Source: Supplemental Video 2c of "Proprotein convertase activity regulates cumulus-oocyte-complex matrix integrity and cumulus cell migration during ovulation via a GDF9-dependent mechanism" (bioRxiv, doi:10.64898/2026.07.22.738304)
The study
The authors block proprotein convertases (enzymes that cut and activate other proteins) with an inhibitor, PCI, in mouse follicles and cumulus-oocyte complexes (the oocyte plus surrounding cumulus cells), and examine the cumulus cells and the oocyte.

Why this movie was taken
It is a reference group for an in vitro fertilization test comparing complexes matured in culture with or without PCI. Here the complexes matured inside hormone-stimulated CD-1 females, were collected from the oviduct ampulla and received no PCI. They were incubated with CD-1 sperm for 6 h, washed and moved to KSOM medium in an EmbryoScope+ time-lapse incubator. Transmitted light, no fluorescent marker. Layout: 4 × 4 grid, Wells 1 to 16, each with its own clock in hours, about 6.1 to 119.9 h. The clock's zero point (probably sperm addition) and the frame interval are not stated for this movie. No scale bar.

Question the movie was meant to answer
What happens in each well over about five days after in vivo matured eggs are incubated with sperm?

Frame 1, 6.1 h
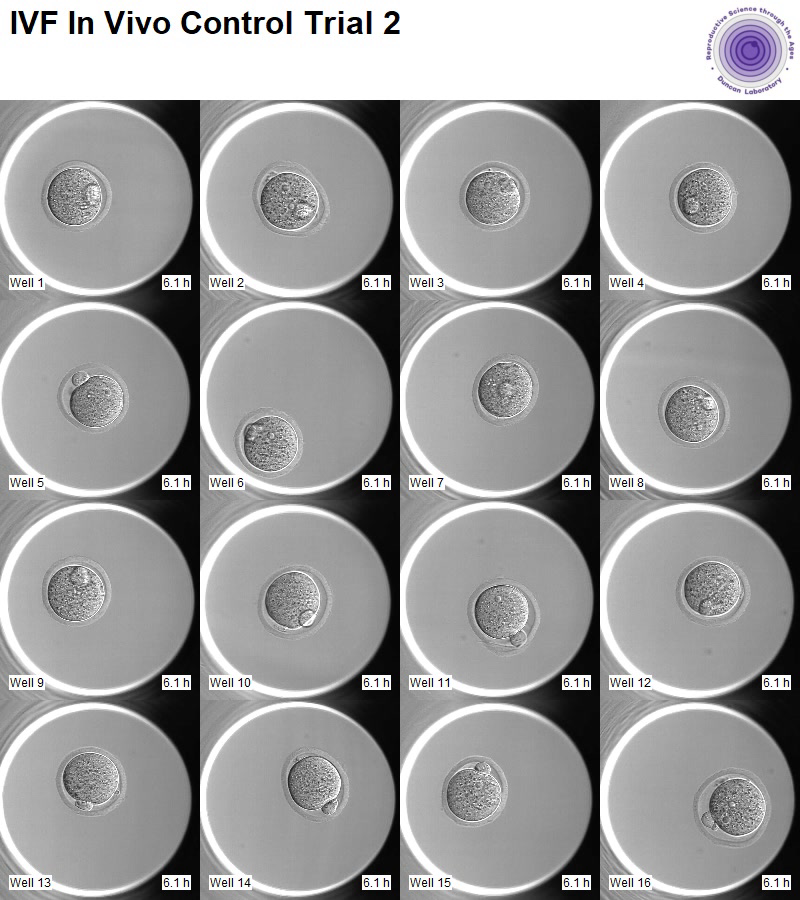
Each well holds one mouse egg, a single large cell with granular cytoplasm inside its zona pellucida, the glycoprotein coat that sperm must cross. The cumulus cells are already gone from around the eggs, probably dispersed by sperm enzymes and the wash. An ovulated mouse egg waits at metaphase II. It is known from other work that sperm fusion delivers PLCζ, whose calcium oscillations release this arrest. The egg then extrudes a second polar body, hardens its zona against further sperm, and builds maternal and paternal pronuclei. A competent zygote goes on to cleave, switch on its own genome mainly at the two-cell stage, compact, and form a blastocyst.

This group, matured in vivo without PCI, sets the benchmark for that sequence, testing whether each egg can be fertilized and sustain development.

At 6.1 h all sixteen are still uncleaved. Small polar bodies sit under the zona, clearest beside the eggs in Wells 5, 11 and 13–16; in most others similar bodies seem to lie over or under the egg. Faint round outlines in the cytoplasm of Wells 2, 5 and 6 are probably pronuclei, which fits this hour if the clock began at sperm addition. One focal plane cannot reliably count pronuclei or separate first from second polar bodies, so cleavage will be the firmer test, although parthenogenetically activated eggs can also divide.

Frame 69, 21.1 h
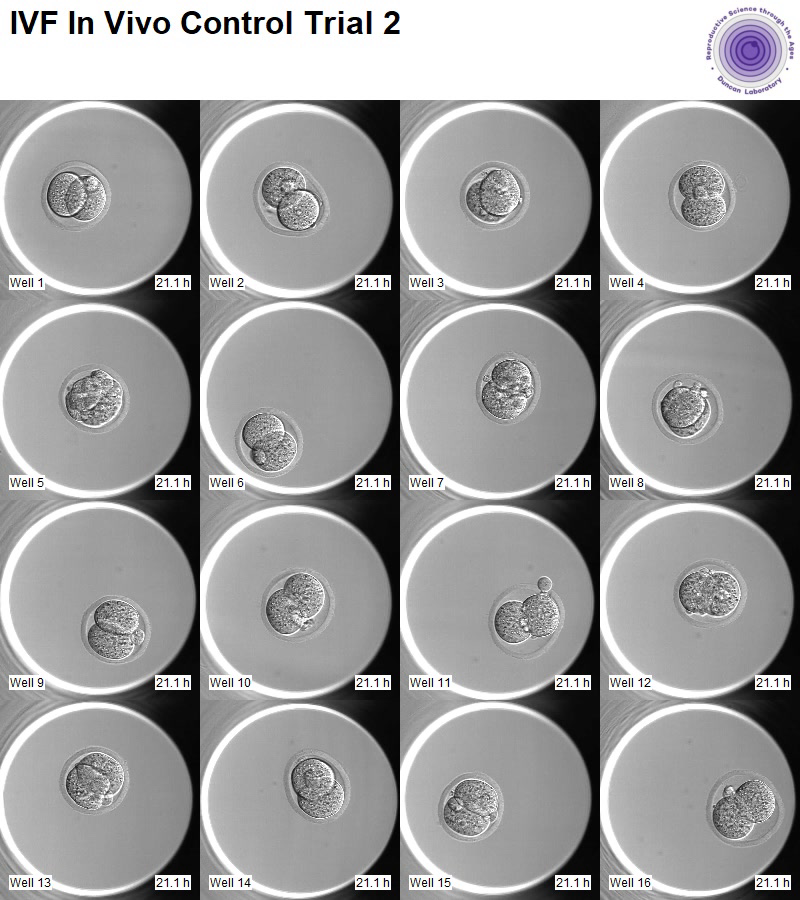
The zygotes complete their first mitosis in this interval, a strong sign that the eggs were activated. By 21.1 h nearly all wells hold two similar-sized blastomeres. Well 5, the last to start, first creases at about 19.5 h and is still lobed and irregular.

Round, nucleolus-bearing outlines, most likely pronuclei, became clearer around 9–12 h, notably in Wells 11, 12 and 16. They then faded before division, as expected when CDK1–cyclin B dissolves the pronuclear envelopes and the parental chromosomes meet on one spindle. Well 16 is furrowing by 15.8 h and Wells 2 and 12 by 16.4 h; most others divide by 18.2 h, while Well 13 is only beginning to ruffle at 18.7 h. This spread of almost 4 h probably reflects differences in sperm entry time and S-phase length.

The surfaces of many eggs ruffle strongly while they divide, as in Wells 2, 5, 8 and 13, and most smooth within a few hours, probably as cortical tension settles after cytokinesis. In Well 11 a small body, probably a polar body or fragment, leaves through an apparent gap in the zona between 16.4 and 17.0 h, just as the egg changes shape to cleave, so the dividing cell may have pushed it out; both blastomeres look intact. A thin filament on the outside of Well 4's zona is probably a sperm tail.

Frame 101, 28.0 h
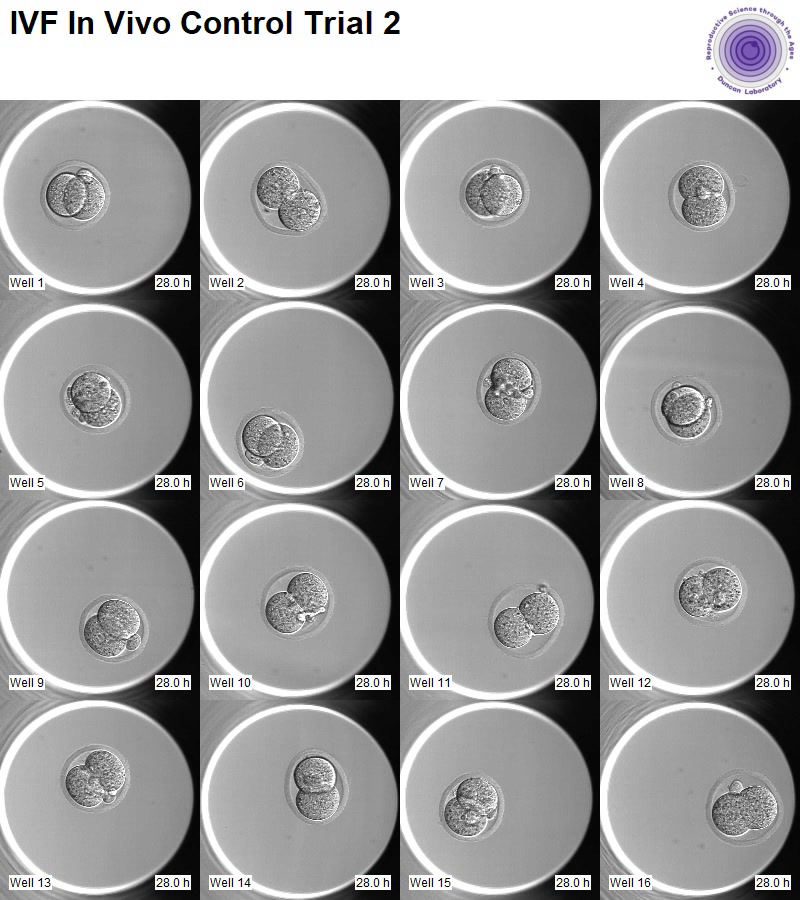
The embryos stay at the two-cell stage, with no second cleavage visible in any well. The pause is normal: other work shows that mouse two-cell blastomeres have an unusually long G2, so this cycle lasts around 20 h. During it, the major wave of genome activation replaces maternal transcripts being degraded. That is probably under way here, but transmitted light cannot show it.

The sister blastomeres become rounder and more distinct in Wells 10, 11 and 13, consistent with the cortex settling after cytokinesis. They touch over limited areas and shift against each other, as in Well 6, which fits weak adhesion before compaction.

Well 5 stays irregular until about 23 h, then shows two overlapping rounded main cells with small bodies beside them, probably fragments from a disordered or late cleavage. It therefore resolves within about 4 h of its first crease, and changes little afterward. In Well 11, the body outside the zona is intact at 24.7 h and a shrunken, grainy remnant at 24.9 h. So abrupt a loss suggests lysis, while both blastomeres remain intact; this supports its being a polar body or fragment.

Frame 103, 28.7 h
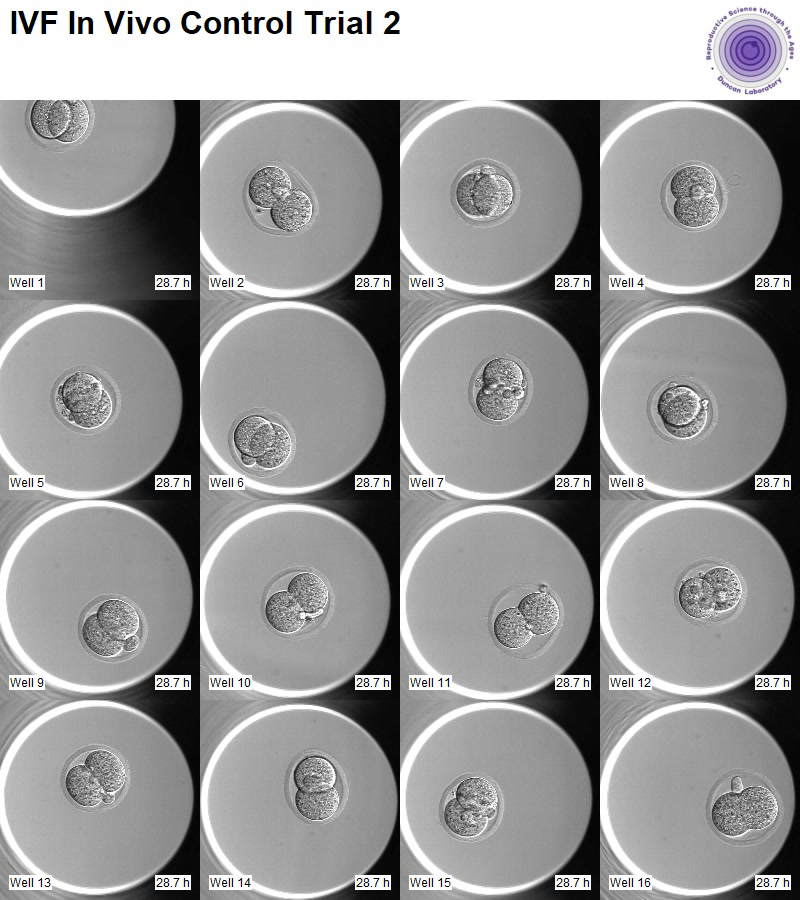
All sixteen embryos remain at the two-cell stage, with no new furrow or cleavage, as expected only 40 minutes further into their long second cell cycle. Both blastomeres in each well keep their size, granular cytoplasm and smooth outlines, so none shows signs of lysis or new fragmentation. Well 5 also holds its two main cells with the small bodies still beside them, which suggests that its earlier disorder has stabilized for now.

The one visible local change is in Well 16, where the small body under the zona, probably a polar body, goes from rounded to taller and narrower while its neighbouring blastomeres hardly change. It may be deforming or simply turning in the perivitelline space; either way, this says little about the embryo's own progress.

The embryo in Well 1 has not migrated: its well wall shifted with it, so the dish or stage moved, and the part of the zona now out of view cannot be assessed.

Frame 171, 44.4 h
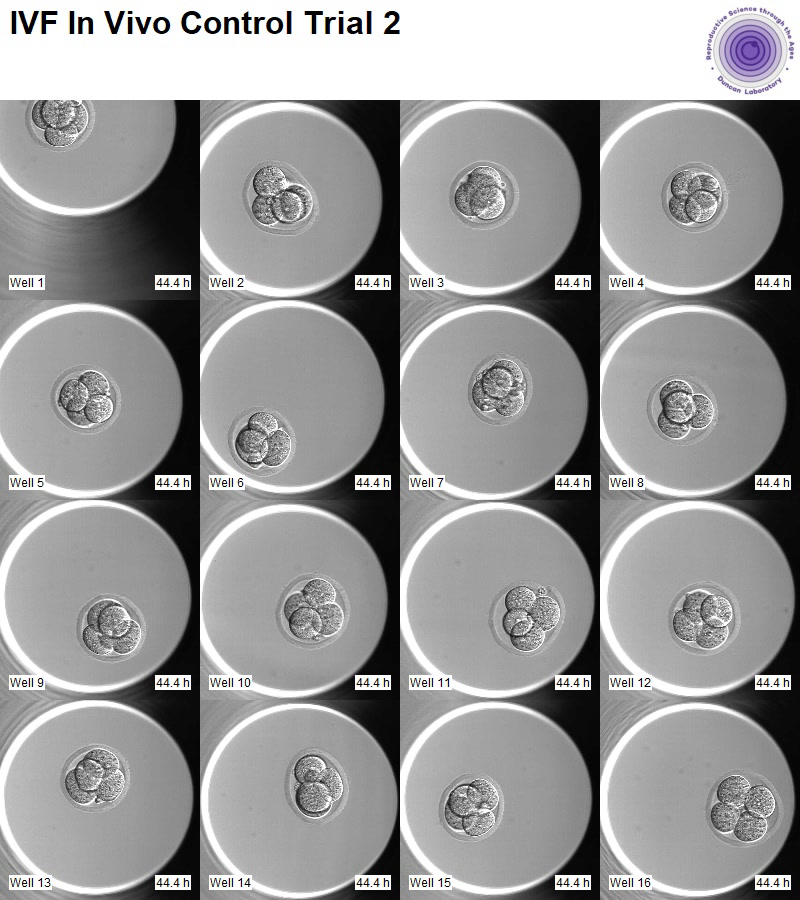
The embryos complete their second cleavage in this interval. Wells 6 and 16 are dividing by about 36.8 h and have four cells by 38.7 and 37.8 h. At 44.4 h the wells show about four blastomeres, though overlap prevents an exact count in some. Well 14 is among the last: its lower cell divides at about 41.6 h and its upper cell at 42.3 h. Three cells are plain and the fourth lies mostly behind the front one, where it shows as a rim of cytoplasm. Well 13 is later still, with three cells at about 43 h.

Sister blastomeres do not divide together: Well 11 holds three cells from about 38.3 to 39.8 h, whereas Well 10 passes through that state in a few tenths of an hour around 38.5 h. Wells 2, 12 and 16, early at first cleavage, are again among the early ones and Well 13 is again late. Across the sixteen embryos the two cleavage times rise together (rank correlation about 0.8), suggesting that timing differences carry over.

Other work shows that blocking embryonic transcription arrests mouse embryos at two cells, so this progress implies effective genome activation. The daughters are smaller because cleavage partitions cytoplasm without growth, and their round, separate outlines show no compaction yet. Well 5 now has similar-sized blastomeres, so its earlier irregularity did not prevent further division.

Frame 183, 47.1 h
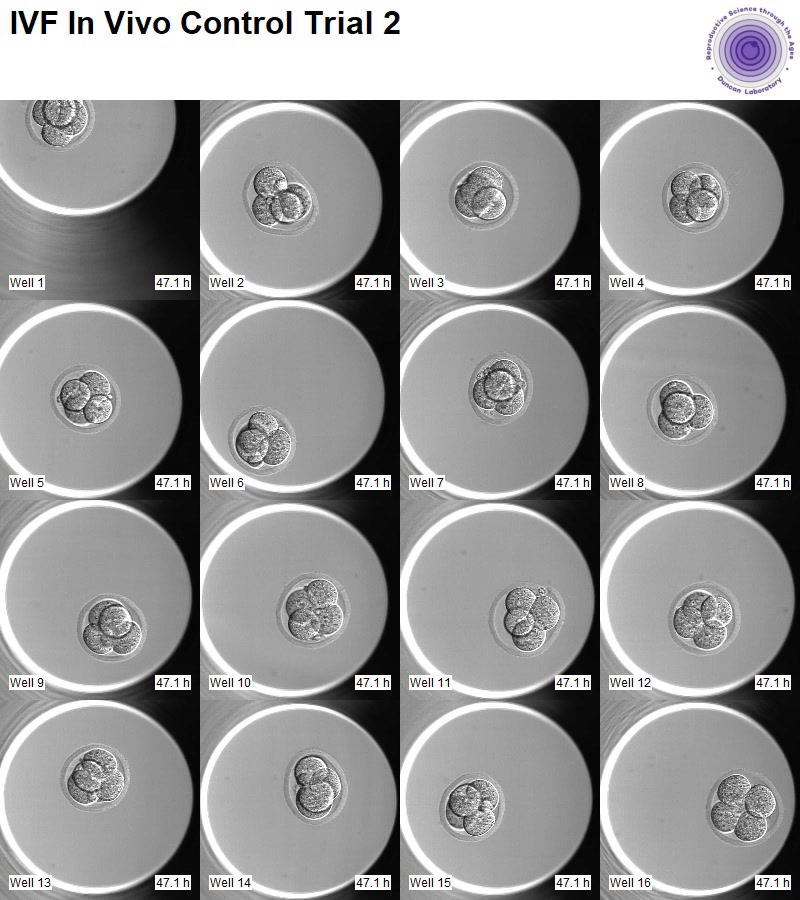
The embryos are in interphase of the four-cell stage, with no third cleavage visible in any well over these 2.7 h. In other mouse embryos this cycle lasts roughly 10–12 h, so even Wells 6 and 16, which had four cells by 38.7 h, are not overdue. The blastomeres are probably copying their DNA and continuing embryonic transcription, neither of which is visible here.

The blastomeres mainly shift against one another. In Well 3 one becomes more distinct from its overlapping sisters, and those in Wells 10 and 11 resettle slightly. Their outlines stay round, as expected for weakly adhesive cells before E-cadherin-dependent compaction. Wells 7, 8 and 9 keep a stacked arrangement, probably near-tetrahedral, whereas Well 16's four cells stay spread nearly in one plane.

Well 14 shows three cells plainly, with the rim of its fourth still visible beneath the front cell throughout. No furrow progresses in it, so it too is resting at four cells rather than stuck in an unfinished division.

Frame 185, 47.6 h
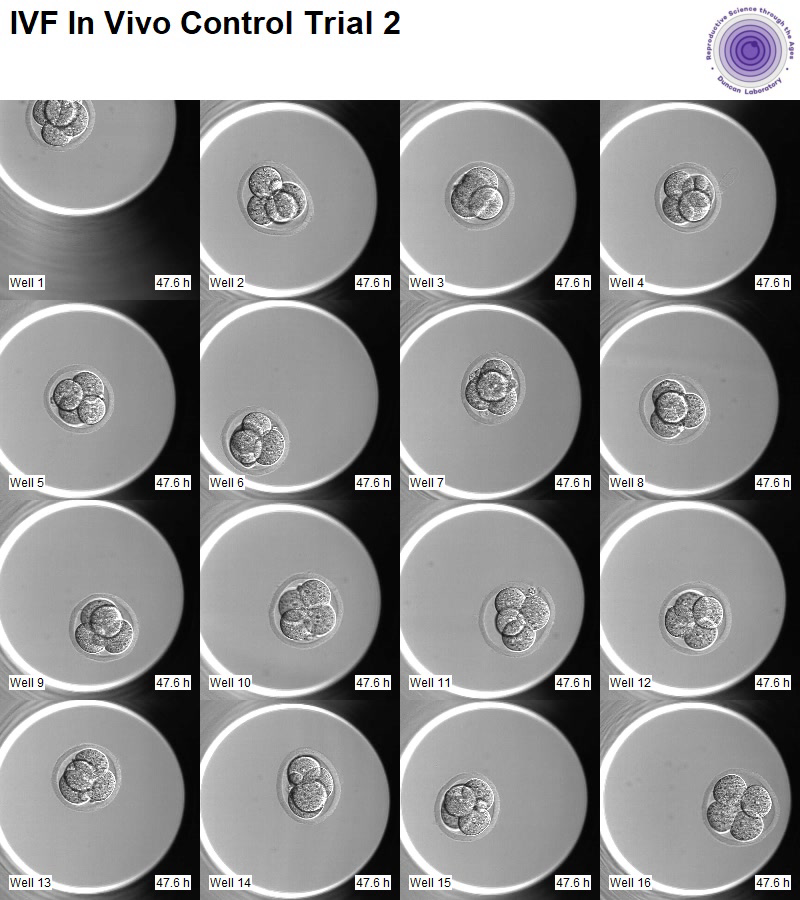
The embryos remain in the four-cell stage, with no new furrow or third cleavage in any well. Half an hour is only a small part of this cell cycle, so the lack of division does not suggest arrest. All the embryos keep intact, granular blastomeres with smooth outlines.

The only local changes are small ones. In Well 12, the round outline of one blastomere, which overlaps its neighbours, looks more complete than at 47.1 h. It had looked equally complete before 46.6 h, so this is a slight change in overlap or focus, not a directed slide and not rounding ahead of mitosis. Such small resettling fits weakly adhesive cells before compaction. Wells 7 and 8 keep their stacked arrangement, and in Well 11 the small body near the zona persists without visible effect on the four blastomeres.

In Well 14, the rim of the fourth blastomere stays visible beneath the front cell, so all sixteen embryos are consistent with four cells, although overlap still prevents a firm count in some.

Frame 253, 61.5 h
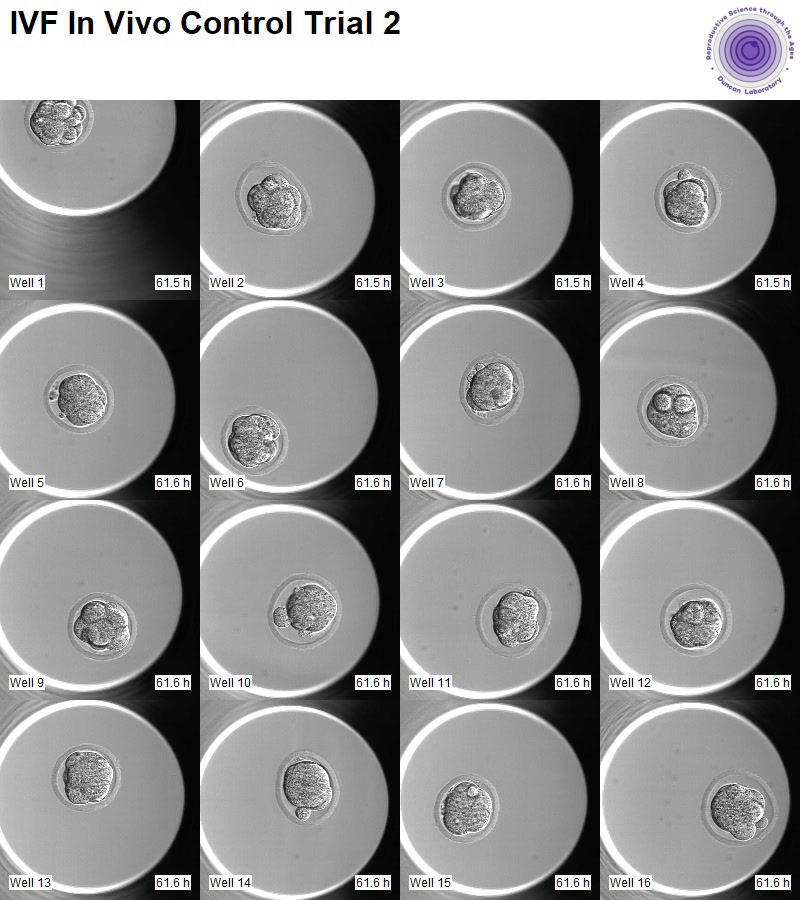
The embryos complete their third cleavage and most compact into morulae. Well 6 divides first, at about 49.0 h, followed by Wells 10, 11 and 16 near 50 h. By 52.3 h Wells 3, 8, 12 and 14 also exceed four cells, while Wells 4, 5, 7, 9, 13 and 15 are still at four. Well 13 is the last, at about 56 h, having also been late at the two earlier cleavages. Overlap prevents exact counts.

The blastomeres then flatten together and lose their separate outlines. Wells 3 and 10 are well advanced by about 57 h and Well 11 by 58 h, Wells 13 and 15 only by about 60–61 h, while Well 9 remains clearly lobed. Other work attributes compaction to E-cadherin adhesion plus actomyosin tension at the outward-facing surfaces, alongside the polarization that prepares outer cells to become trophectoderm.

Some embryos loosen again: Wells 3 and 11, nearly smooth at 59 h, are lobed by about 61.5 h, and rounded cells stand out in Wells 8 and 12. This probably reflects mitotic rounding toward 16 cells, not failed compaction. The body newly protruding in Well 10 could be a rounding cell or an excluded cell or fragment.

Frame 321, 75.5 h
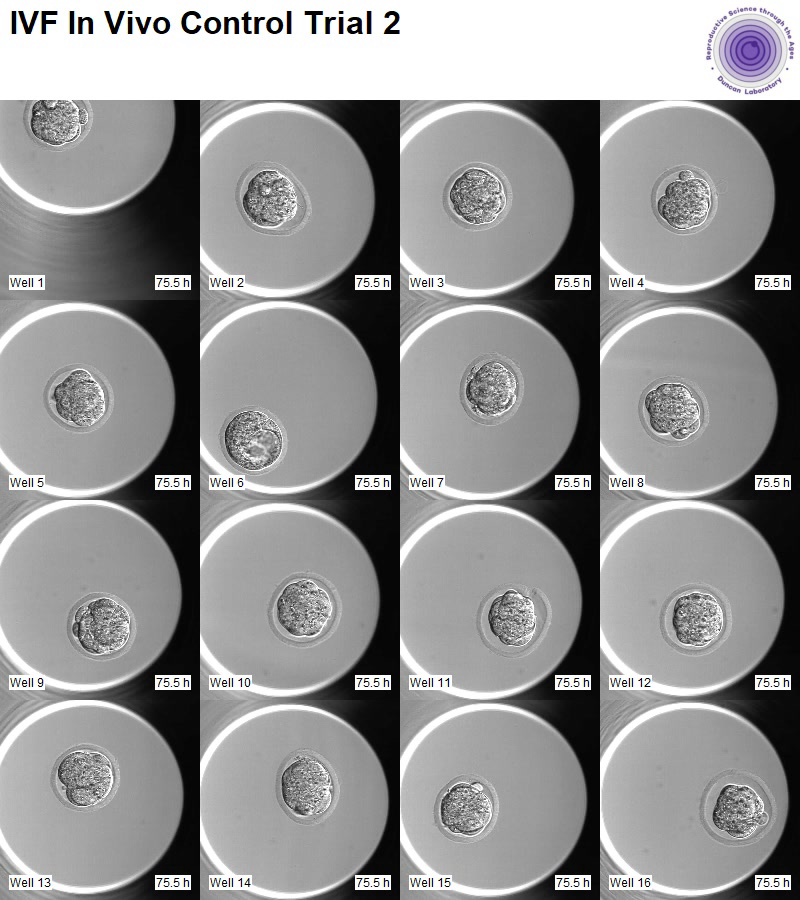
The embryos pass through further cleavage as morulae, and the first blastocyst begins to form. Rounded cells in Wells 3, 7 and 8 rejoin their clusters, and surfaces become finer-grained, fitting smaller, more numerous cells, probably 16 to 32. In Well 8 the two prominent spheres of 61.6 h are gone by 66.3 h, supporting mitotic rounding, followed by re-compaction. Well 10's protruding body is also no longer separate by 63.8 h, making a rounding cell likelier than an excluded one. Well 4's small outlying body persists, so it is probably a polar body or excluded fragment.

Well 6 shows no clear cavity at 73.3 h, but by 75.5 h it is rounder, nearly fills its zona and contains a pale off-centre space, the early blastocoel. Other work shows that outer cells seal tight junctions and pump sodium inward with Na⁺/K⁺-ATPase, and water follows. Well 16, equally early at four cells, has no clear cavity, so early cleavage alone does not set cavitation time.

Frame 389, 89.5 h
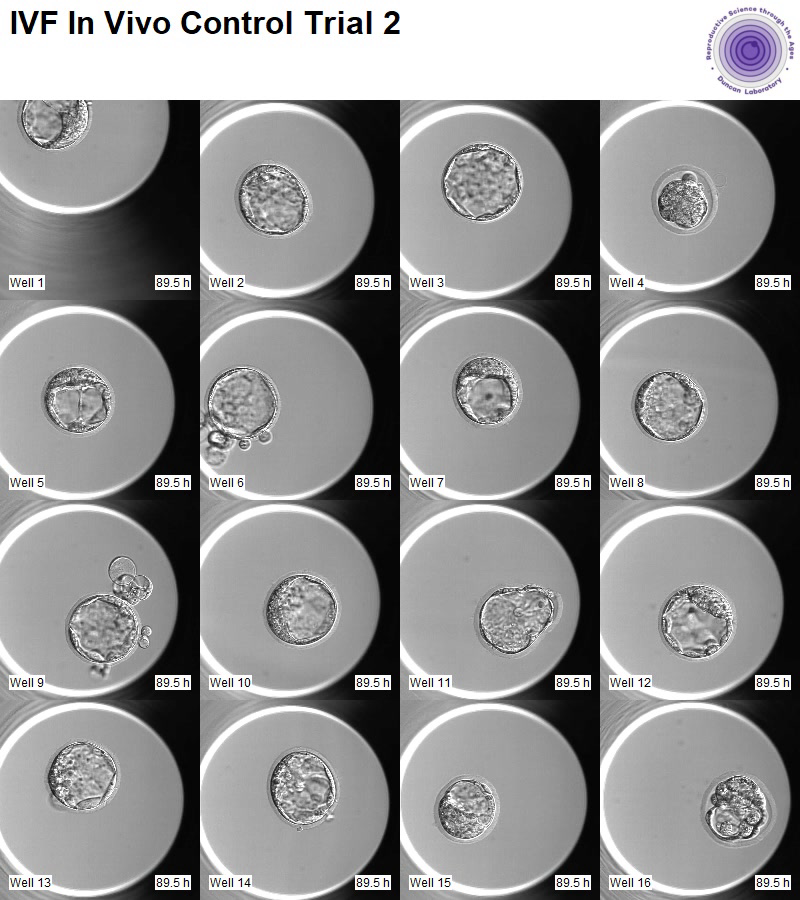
Fifteen of the sixteen embryos now form a blastocoel, as the trophectoderm seals and pumps fluid into a widening cavity. Well 9's is clear by about 76.1 h, Wells 3 and 12 follow near 77 h and Well 13 near 78 h, although Well 13 was late at every early cleavage. Wells 2, 5, 8 and 10 show clear cavities only at about 83.5–85 h, and Well 15 from about 86.5 h. Dense caps beside the cavities in Wells 5, 7 and 12 are probably inner cell mass. Well 5's early irregularity therefore did not prevent blastulation. Well 4 alone remains a compact cluster.

The seal can fail early. Well 7's cavity shrinks abruptly at 84.4 h and refills. Well 16 carries rounded, loosely attached cells from about 77.8 h, yet opens a cavity at about 80.5 h that becomes large by 85 h. It empties between 85.2 and 85.6 h, leaving the embryo small inside a roomy zona, and is only partly rebuilt by 89.5 h. Leaking junctions or contraction are both possible.

Expansion stretches and thins the zona. Vesicles emerge outside it in Well 6 by about 80.5 h and at several sites in Well 9 by 82.1 h, probably trophectoderm pushing through small openings. Well 14 sends out a slender stalk at about 86.5 h, which has withdrawn by 89.5 h. Well 11 bulges through its coat, apparently starting to hatch, perhaps using its earlier gap.

